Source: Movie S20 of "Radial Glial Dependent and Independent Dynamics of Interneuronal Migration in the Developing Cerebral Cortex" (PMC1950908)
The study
The authors live-image genetically labelled interneurons, which arise in the ganglionic eminence and enter the developing mouse cerebral wall, to study how they move within the cortex and whether radial glia influence this movement.

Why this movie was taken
It is part of the basic description of interneuron movement in different zones of the cerebral wall; this one covers the ventricular zone. It shows a vibratome slice of embryonic day 16 cortex from Dlx5/6-cre-IRES-EGFP mice, in which only interneurons generated in the ganglionic eminence express EGFP (green). No experimental perturbation is described, and radial glia are not labelled in this movie. Single panel, confocal time-lapse; printed labels mark the ventricular zone (VZ, left) and the ventricle (bottom). Which side is medial or lateral is not marked. The movie has 85 frames over 11.2 h, which fits the 8 min interval stated for related movies. There is no printed clock or scale bar.

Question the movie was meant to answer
How do interneurons move within the ventricular zone, in which directions, and how do their processes and cell bodies behave over time?

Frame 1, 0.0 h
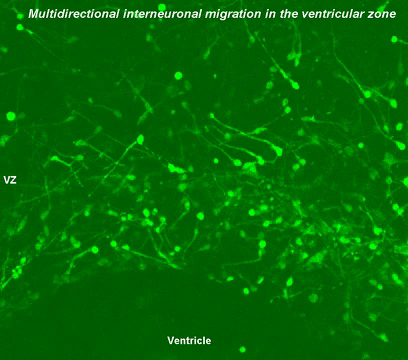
Interneurons born in the ganglionic eminence have already entered this slice of embryonic day 16 cortex and populate its ventricular zone, the progenitor layer that lines the ventricle. Dlx5/6-driven Cre and EGFP label only these immigrants, so the dark tissue between them is not empty: it holds radial glia and other progenitors that the movie cannot show. In other work, such an interneuron extends a leading process that branches and samples guidance cues. The centrosome and a cytoplasmic swelling then advance into that process, and microtubule pulling plus actomyosin contraction behind the nucleus bring the cell body forward in jumps. The movie tests whether cells here share one heading, as in a tangential stream, or move independently.

At the start the population is polarized but not aligned. Many somata carry one long process; some processes point toward the pia, others toward the ventricle, and others run obliquely or along the ventricular surface, where labelled cells are crowded. A few processes fork or bend, which fits exploration of several routes. Process orientation only predicts heading, since a trailing process can look similar in a still. Round somata without visible processes may be pausing, dying, or extending processes out of the focal plane.

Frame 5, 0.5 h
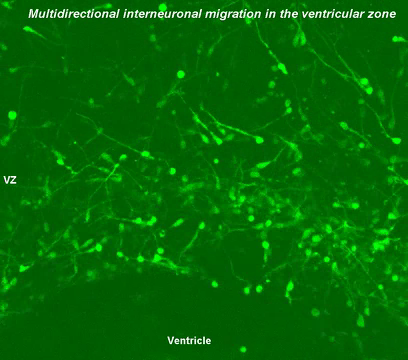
Interneurons are moving individually along their leading processes, so several of the long processes seen at the start are now confirmed as leading. Three neighbours in the mid-VZ advance obliquely toward the pia, and two cells farther pialward do the same. A nearby cell with a bent process also heads pialward but slants the opposite way. Meanwhile another cell moves down its process toward the ventricle, and one just above the ventricle glides toward its surface. Almost motionless round somata show that tissue drift cannot explain these displacements.

The ventricle-directed cell shows saltation: its soma barely moves, jumps within one 8-minute step, then nearly stops. This fits forward pulling of the nucleus with rear actomyosin contraction, though neither is labelled. The pialward cells look more continuous at this sampling.

Near the ventricle, one almost stationary soma keeps its proximal process, but the sideways distal part fades, probably through retraction, although leaving focus is possible. Opposed headings among neighbours argue against one shared directional cue dominating here.

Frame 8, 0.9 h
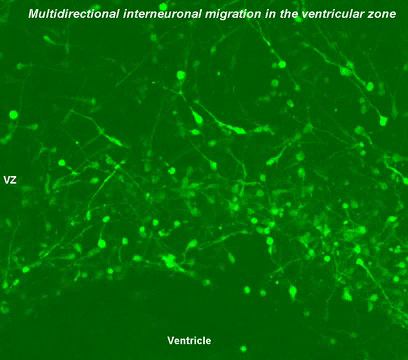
Pialward interneurons are also moving by saltation, which their steadier advance in the first half hour did not show. Two mid-VZ cells keep their somata nearly still at first. Each soma then stretches into its leading process, travels about two to three soma lengths in one or two steps and ends closer to the pia. The elongation probably reflects the nucleus being squeezed or pulled into the process, though the nucleus is not labelled. A third cell nearby advances early and then slows, so the cycles are not synchronized. Farther pialward, one of two touching somata jumps ahead while its partner barely moves, which argues for cell-intrinsic timing.

Opposite headings persist. Near the ventricle, one soma descends along its process and then slows. In the crowded region, another moves obliquely ventricleward behind a long process that was visible before the soma advanced. At the ventricular border, somata appear to shift tangentially and gather, although overlap prevents tracking each one.

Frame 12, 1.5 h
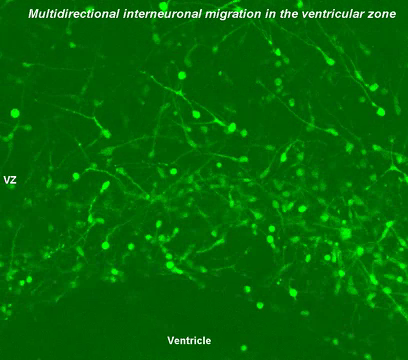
Interneurons are extending and branching their leading processes while their somata pause, so choosing a route and moving the nucleus appear as separate phases. In the mid-VZ, one process tip creeps pialward while the somata beneath it stay nearly still. The rear soma there now has a forked swelling just ahead of it, probably the cytoplasmic dilation that precedes a nuclear jump. A nearby cell steps pialward early, then stops as its process lengthens greatly. Two cells farther pialward do the reverse, holding still and then advancing late.

Downward travel continues too. One soma in the crowded zone glides along its process toward the ventricle, and another appears stretched at the upper end of a pre-existing process, drops a short way and rounds up. A cell with a branch point now extends arms both pialward and ventricleward, and a thin process runs along the ventricular surface. Such branching could offer alternative headings, though none has yet been chosen.

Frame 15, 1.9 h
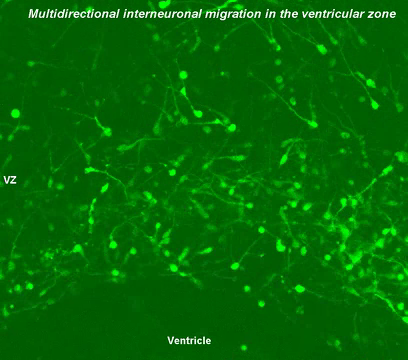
Interneurons are now resolving branched leading processes and turning. The cell that had pialward and ventricleward arms moves its soma into the branch point. Its pialward arm then disappears while the ventricleward arm lengthens and the soma stretches into it, so it has chosen a route by keeping one branch. The losing arm probably retracted, with microtubules and traction shifting to the survivor. Another soma apparently jumps into its branch point within one step, with both arms still present.

Cells at the ventricular border also redirect. One soma loses its short ventricle-directed process and extends a long one along the surface. Another follows the thin process seen earlier, gliding along the border and slowing as the process bends obliquely pialward. Arrival at the ventricle therefore need not end migration.

Elsewhere, pialward and ventricleward travel continues. The rear mid-VZ soma has not followed its forked swelling, so the swelling does not guarantee an immediate nuclear jump.

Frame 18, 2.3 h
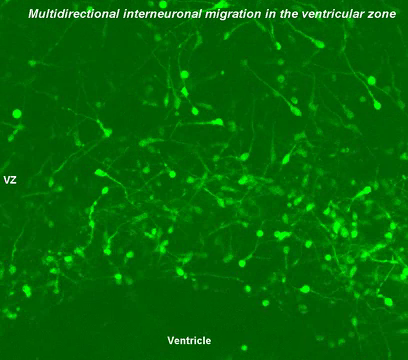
Interneurons are carrying their nuclei into routes their leading processes had already laid out, in several directions at once. The rear mid-VZ soma finally enters its forked swelling around 2.1 h. One arm persists, running roughly parallel to the ventricle, while the other is no longer evident. This supports the swelling as a staging site for a delayed nuclear jump. The cell that kept its ventricleward arm stretches and steps into it, confirming that choice.

A pialward cell pauses, then elongates and advances obliquely, while a soma on the opposite heading descends and its process shortens. Another glides tangentially, jumping early and then slowing.

A mid-VZ cell apparently turns: its tangential process disappears and a long pialward one takes over. At the ventricular border, one cell greatly lengthens a process along the surface as its soma edges forward, and another backs away from the border along its former trailing-looking process. That process was therefore leading, and contact with the border probably permits reorientation, though no cue is visible.

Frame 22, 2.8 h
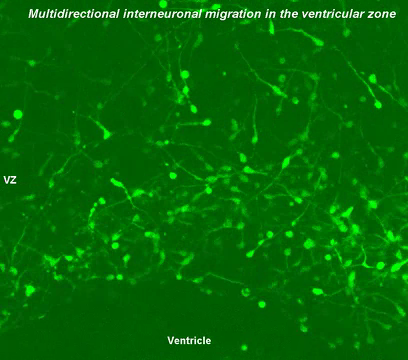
Interneurons are routing their nuclei around bends in leading processes already laid down, so the process sets the path even when it is not straight. A soma near the ventricle first moves to the kink in its process, then turns and runs obliquely pialward, elongating on the way. Another travels tangentially, jumps by 2.7 h and stalls before a bend where its process turns pialward and looks thickened.

A ventricleward cell shows the sequence most clearly. A swelling forms in its process while the soma lags behind, the soma stretches into that site one step later, then shortens. This matches staged nuclear translocation, with the centrosome probably in the swelling. Another descends only in the last step after a long pause, while mid-VZ neighbours advance pialward.

One cell at the ventricular border instead glides gradually along its surface process, so not all movement here is strongly saltatory. Near it, a stationary round cell becomes ring-like and speckled, possibly degenerating.

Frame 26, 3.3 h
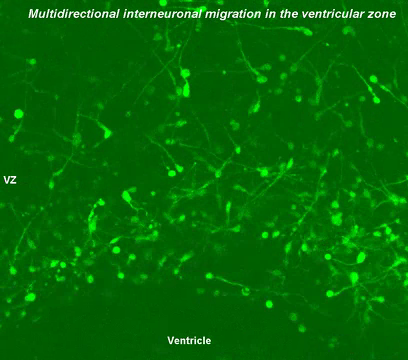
Interneurons keep steering their somata along paths laid down by the leading process, even around sharp corners. In the crowded zone, one soma first tapers into its L-shaped process, reaches the corner by 3.1 h, then turns pialward, rounds up and slows. This right-angle turn strengthens the earlier evidence that the process sets the route, with the nucleus probably pulled towards a centrosome already in the new segment.

Immediately beside it, another soma descends toward the ventricle over successive steps, so opposite headings coexist within a few cell widths. In the mid-VZ, a tangential soma stretches into a rod and then rounds up farther along, one saltatory cycle. A pialward neighbour instead advances about one soma length or more in every step from 2.8 to 3.2 h and then almost stops, so a run can join several steps before the pause.

Along the ventricular surface, the gliding cell's soma advances as its process appears to extend beyond the ring-like cell, which stays put. That cell, probably degenerating, evidently does not block the process.

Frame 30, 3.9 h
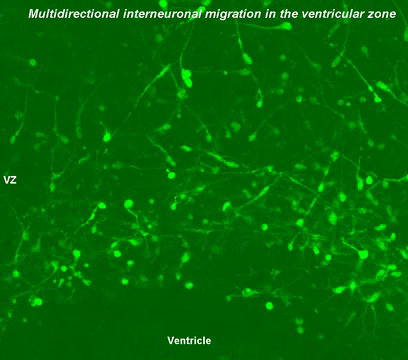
Interneurons are replacing whole leading processes as well as following or pruning existing ones. In the crowded zone, one soma loses its curved sideways process by 3.6 h while a straight pialward arm and a ventricleward arm become visible. The ventricleward arm then fades and the pialward arm remains. The soma stays nearly still throughout, so cytoskeletal repolarization probably precedes nuclear movement, though heading is not yet proven and part of the loss could be defocus.

Opposed travel continues nearby: a spindle-shaped soma descends obliquely along its long process, leaving a thin trailing process, while another climbs pialward over successive steps and then slows. Farther pialward, one cell enters an oblique process already present at 3.3 h and stretches ventricleward, whereas a neighbour makes most of its pialward advance between 3.6 and 3.7 h.

The ventricular-surface cell, which I called a gradual glider, now pauses, steps forward, and by 3.9 h seems to reach the ring-like cell, where overlap obscures it.

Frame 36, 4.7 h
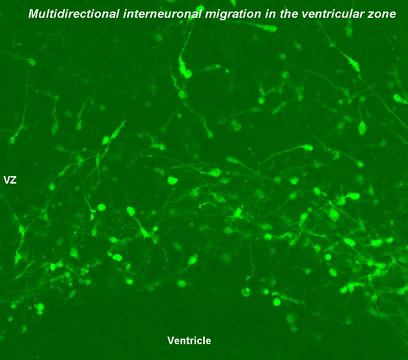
Interneurons are now converting newly established polarity into soma movement. In the crowded zone, a soma, probably the one that replaced its sideways process, moves gradually into its surviving pialward arm, elongating as it goes. This supports repolarization before nuclear advance.

Pre-existing processes still set curved routes. One soma climbs pialward until about 4.3 h, then turns tangentially along an arched process. Another enters from the side along its long process, rounds up around 4.4 h, then stretches and advances obliquely ventricleward, completing another pause-and-jump cycle. In the mid-VZ, a spindle-shaped soma descends over several steps, reaching an almost stationary round cell, while a pialward cell farther up advances in the opposite direction.

A process also probes the ventricular border. Between 4.3 and 4.5 h it descends from the labelled cells above, thin and wavy, until its tip touches the ring-like cell; by 4.7 h the tip lies just short of it and no soma has followed. Farther from the border, a round soma gains a wavy, thickened strand at its side, which may be a neighbour's process rather than its own. A small labelled body also emerges beyond the ring-like cell, possibly the surface migrant, although overlap leaves its identity uncertain.

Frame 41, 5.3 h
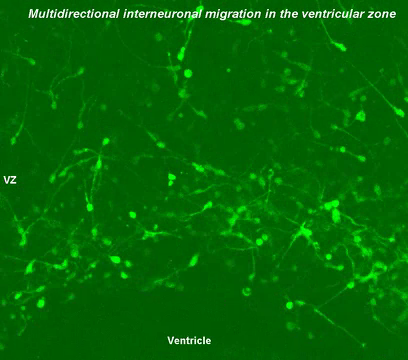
Interneurons keep moving their somata along pre-existing processes while others extend new ones, and headings remain mixed. In the mid-VZ, a stretched soma slides ventricleward past an almost stationary neighbour around 5.1 h and stays elongated beyond it, so contact need not stop migration or impose direction. The soma on the arched process holds back until 4.9 h, then descends obliquely along it, as in delayed nuclear translocation. Farther pialward, one soma climbs away from its motionless round partner, and another travels up a long oblique process already present at 4.7 h.

Along the ventricular border, a round soma advances while a process ahead lengthens greatly and angles ventricleward, though overlap leaves its owner uncertain. Nearby, another cell sends a thin process down to the border by 5.3 h with little soma movement, probably exploration before any nuclear step. A cluster in the crowded zone becomes star-shaped, perhaps a soma entering a branch point.

One stationary mid-VZ cell turns crescent-shaped, then splits into small rounded bodies, more likely degeneration than division.

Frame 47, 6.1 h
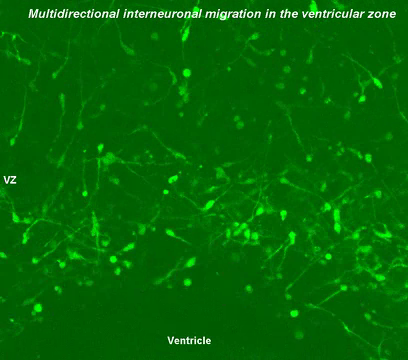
Interneurons are completing full turning cycles: polarity changes first and the soma follows. In the crowded zone, a cell whose process had slanted sideways loses it by about 5.7 h, grows a ventricleward one, and stretches into it as two lobes only at 6.1 h. The lobes probably reflect the nucleus being drawn toward a forward swelling.

The star-shaped cluster proves to hold more than one cell. One soma slides into a ventricleward arm by 5.6 h and stalls; a second stretches after it and apparently catches up, so one track can serve successive migrants.

Probing of the ventricular border can end in withdrawal. The wavy process above the ring-like cell thickens near its tip, and by 5.7 h a soma-sized body has moved back up it and the process is gone; this could be a retracting swelling or a small soma leaving the border. Elsewhere at the border, a soma becomes visible at the bend of a thin process by 5.7 h, then barely moves as the process lengthens obliquely pialward. It may be a border migrant reversing, but overlapping round bodies hide where it came from. Another process along the border ends in a new fork, still exploring.

Farther pialward, one soma climbs slowly and then accelerates, while a neighbour advances steadily. The fragmented mid-VZ cell stays put, supporting degeneration.

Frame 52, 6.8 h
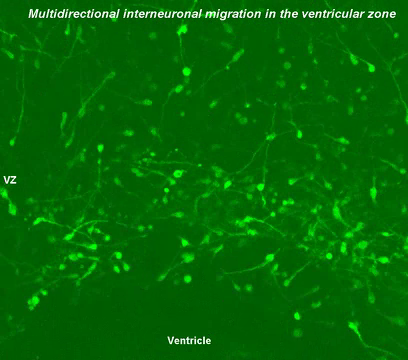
Interneurons now carry their somata into routes prepared earlier. At the ventricular border, the soma at the bend moves about two soma lengths pialward by 6.5 h into its long oblique process, so that process was leading and this border cell is now heading away from the ventricle. Close by, a soma descends obliquely, mostly before 6.4 h. Another enters the forked process along the border, pauses until 6.5 h, then slides onward.

Above them, what looked like one soma with two ventricleward arms separates by 6.5 h into two bodies, one per arm. These are probably overlapping migrants that parted, so not every apparent fork is a branched cell. A pialward cell jumps between 6.4 and 6.7 h, then stalls, while others climb their long processes.

The two-lobed soma shortens toward its rear and keeps a ventricleward process; the advance may have stalled, unless the lobes were two cells. Elsewhere at the border, a round cell becomes a lumpy cluster, possibly degenerating.

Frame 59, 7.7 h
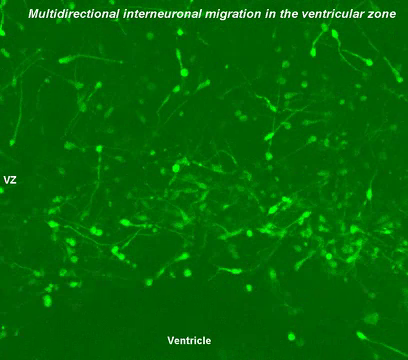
Interneurons are converging from separate routes onto a shared path. Two mid-VZ cells have long leading processes that met at the same pialward site by 6.8 h. One soma jumps first and keeps climbing in further steps; its neighbour barely moves until 7.2 h, then jumps up its own straight process, ending close behind. Independent cytoskeletal cycles probably time each advance, while both could be following the same unlabelled scaffold or each other.

At the ventricular border, a soma creeps along its process, holds almost still from about 7.2 to 7.6 h, then jumps several soma lengths in one step, ahead of which the process now bends. Farther pialward, one soma climbs away from a nearly static neighbour while another glides tangentially. A third cell keeps its long pialward process without moving its soma, so polarity alone does not trigger nuclear advance.

The lumpy border cluster I called possibly degenerating yields a smooth soma that shifts and briefly elongates, so it probably includes a living cell.

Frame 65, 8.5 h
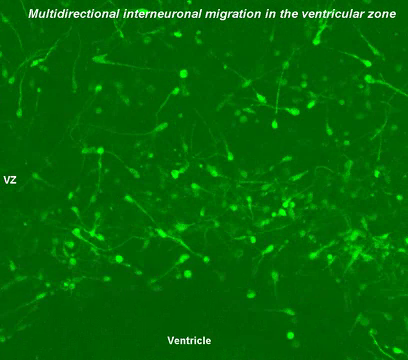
Interneurons that converged on one path now separate, so the sharing was temporary. The lead mid-VZ soma takes an oblique branch by 7.9 h and apparently keeps climbing along it, crossing a soma that arrives tangentially from the opposite side around 8.3 h, while its follower climbs straight pialward. Each process probably steers its own nucleus, even if both cells briefly used the same unlabelled scaffold, and meeting an oncoming cell does not visibly stop either soma.

Other cells also prepare bends before the soma arrives. One descends obliquely ventricleward, moving about one soma length or more in every step, as its process lengthens ahead into an arch running tangentially. Farther pialward, a soma descends past an almost stationary neighbour, while another glides steadily tangentially behind a lengthening process. Near the ventricle, the border cell that jumped earlier advances until about 8.0 h, then nearly stops with a long oblique pialward process ahead.

In the crowded zone, an elongated cluster becomes several rounded bodies, possibly degenerating cells. One soma stretches out beside it at 8.1 h and moves obliquely pialward, so at least one migrant there remains active.

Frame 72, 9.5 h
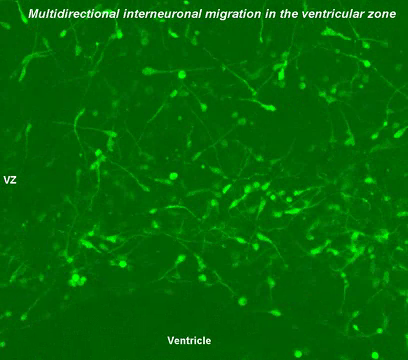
Interneurons are probing the ventricular border with a process before any soma follows. A thin process, probably from a cell just above the border, extends obliquely ventricleward; its tip advances three to four soma lengths between 8.7 and 9.1 h and touches a round border soma that has no clear process of its own. By 9.5 h the two are still in contact and the round soma has shifted about one soma length toward the process, perhaps pulled, while the probing cell has not advanced along its process. A border neighbour with a surface process starts to creep along it from about 8.9 h.

Pialward, one soma elongates and climbs its long process over successive steps. Two tangential cells move in opposite directions: one glides fairly steadily toward a site where its process bends, while the other makes its largest advance between 8.8 and 9.1 h, its process extending past a stationary round cell.

In the crowded zone, elongated somata now share oblique pialward processes that run nearly parallel, and one steps forward by 9.5 h. This is local alignment, possibly along a common unlabelled scaffold. The rounded bodies among them barely move, consistent with degeneration.

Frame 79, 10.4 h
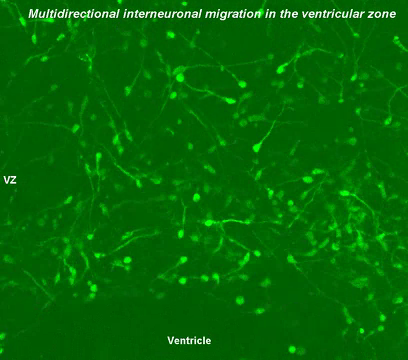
Interneurons are still advancing in opposed directions, so the local alignment was short-lived. From the crowded zone, a cell reveals a long oblique pialward process by 9.6 h. A stretched soma follows by 9.9 h, climbs, then slows and rounds up by 10.4 h, a complete cycle of process first and nucleus second. Just below, another soma descends steadily ventricleward as its process lengthens ahead, and a tangential cell follows its own arched process, which straightens and extends in front of it.

Farther pialward, two tangential cells approach the same stationary round cell from opposite sides, both in small repeated steps. Motor and adhesion cycles probably run often enough here to look smooth at this sampling.

At the ventricular border, the process that had reached the round soma withdraws by about 9.7 h without a soma having travelled down it, so contact with the border region did not commit that cell to the route. The round soma then stays put with no process of its own. Its surface-migrating neighbour creeps on.

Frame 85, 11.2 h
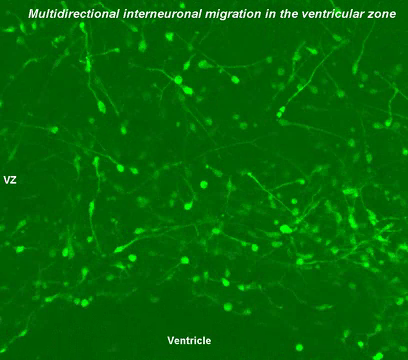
Interneurons are still migrating on independent headings at the end of the movie, each along its own process. In the crowded zone, one process runs roughly parallel to the ventricular surface and then bends obliquely pialward. Its soma glides in repeated steps, stretches by 10.9 to 11.1 h, then rounds up near the bend, probably before turning.

Farther pialward, the two tangential cells keep their opposite headings at the stationary round cell. One slips past it and continues along its long process; the other arrives from the far side and comes to rest against it, as processes appear beyond it. Contact evidently need not stop or turn a migrant. A mid-VZ soma climbs pialward while its neighbour lags. Nearby, a long ventricleward process lies in place before a soma enters its upper end around 10.8 to 10.9 h, stretches into a spindle and descends along it by 11.2 h.

Another pialward soma stalls around 10.9 h as its process extends; two small bodies remain, through fragmentation or loss of focus.

Over 11 h, process remodelling and intermittent soma advance produced multidirectional travel; whether unlabelled radial glia guide it remains untested here.

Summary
Interneurons from the ganglionic eminence migrate through the E16 ventricular zone by extending a leading process and then moving the soma along it. The two phases are often separate. Somata paused while processes lengthened or forked (1.5 h), then stretched, jumped two to three soma lengths within one or two 8-minute steps and rounded up (0.5–0.9, 7.6–7.7 h). A forked swelling near 1.5 h received its soma only around 2.1 h, as expected if the centrosome and swelling lead the nucleus, though neither organelle is labelled. Cells turned by keeping one branch (1.9–2.3 h), rounding existing bends (2.8–3.3 h) or replacing a whole process before moving (3.9–4.7 h). At the ventricular border they glided along the surface, backed away or headed obliquely pialward (1.9–2.3, 6.1–6.5 h), and some reached it with a process that was later withdrawn (4.4–5.7, 8.7–9.7 h). Two mid-VZ cells shared a path near 7.7 h and separated by 8.5 h. Headings were still mixed at 11.2 h. A motionless round cell shifted only about one soma length in 11 h, so tissue drift did not cause these movements.

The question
Interneurons move in many directions within the ventricular zone: pialward, ventricleward, obliquely and tangentially, with opposed headings only a few cell widths apart (0.5, 3.3, 10.4 h). Automated tracks of roughly 35 to 100 mobile somata, depending on threshold, filled every direction, with at most a weak common heading (mean vector 0.14–0.25, against 0.38 in the companion movie of the whole cerebral wall). Processes extend, fork, retract or are replaced, and usually set the path the soma later takes (1.9–2.3, 2.8–3.3 h). Somata often advance by pause and jump (0.5–0.9, 7.2–7.7 h), although some advance in every step at 8-minute sampling (2.8–3.2, 7.7–8.5 h). The movie answers direction and behaviour clearly, but only partly overall: overlap and focus limit tracking, speeds cannot be scaled, medial and lateral are unmarked, and neither guidance cues nor radial glial involvement can be judged.

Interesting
First, cells at the ventricular border can redirect, or probe it and withdraw, rather than stop (1.9–2.3, 4.4–5.7, 6.1–6.5, 8.7–9.7 h). The surface could supply a cue that resets polarity, cells may meet a physical barrier, or they may contact radial glia; companion movies show an interneuron scanning the surface before turning tangential and another turning radial at a radial glial soma. I am fairly sure of the redirection, but not of its cause. Test by tracking cells with a labelled surface and labelled glia while disrupting candidate ventricular signals.

Second, a swelling or new process can wait many minutes before the soma enters it (1.5–2.1, 3.9–4.7 h). In cultured interneurons a swelling lasts about 10 minutes on average (PMC7642122), so the wait near 1.5 h looks long. Route choice and nuclear movement may be separately triggered. I am moderately sure. Test by imaging centrosome, nucleus and myosin II every minute, with local myosin inhibition.

Third, separate cells briefly used the same path (5.6–6.1, 7.7 h), then two parted (8.5 h). They may share a scaffold, follow one another or coincide by projection. I am unsure. Test with two-colour imaging of interneurons and radial glia in three dimensions, comparing path overlap with randomized tracks and ablating leaders.

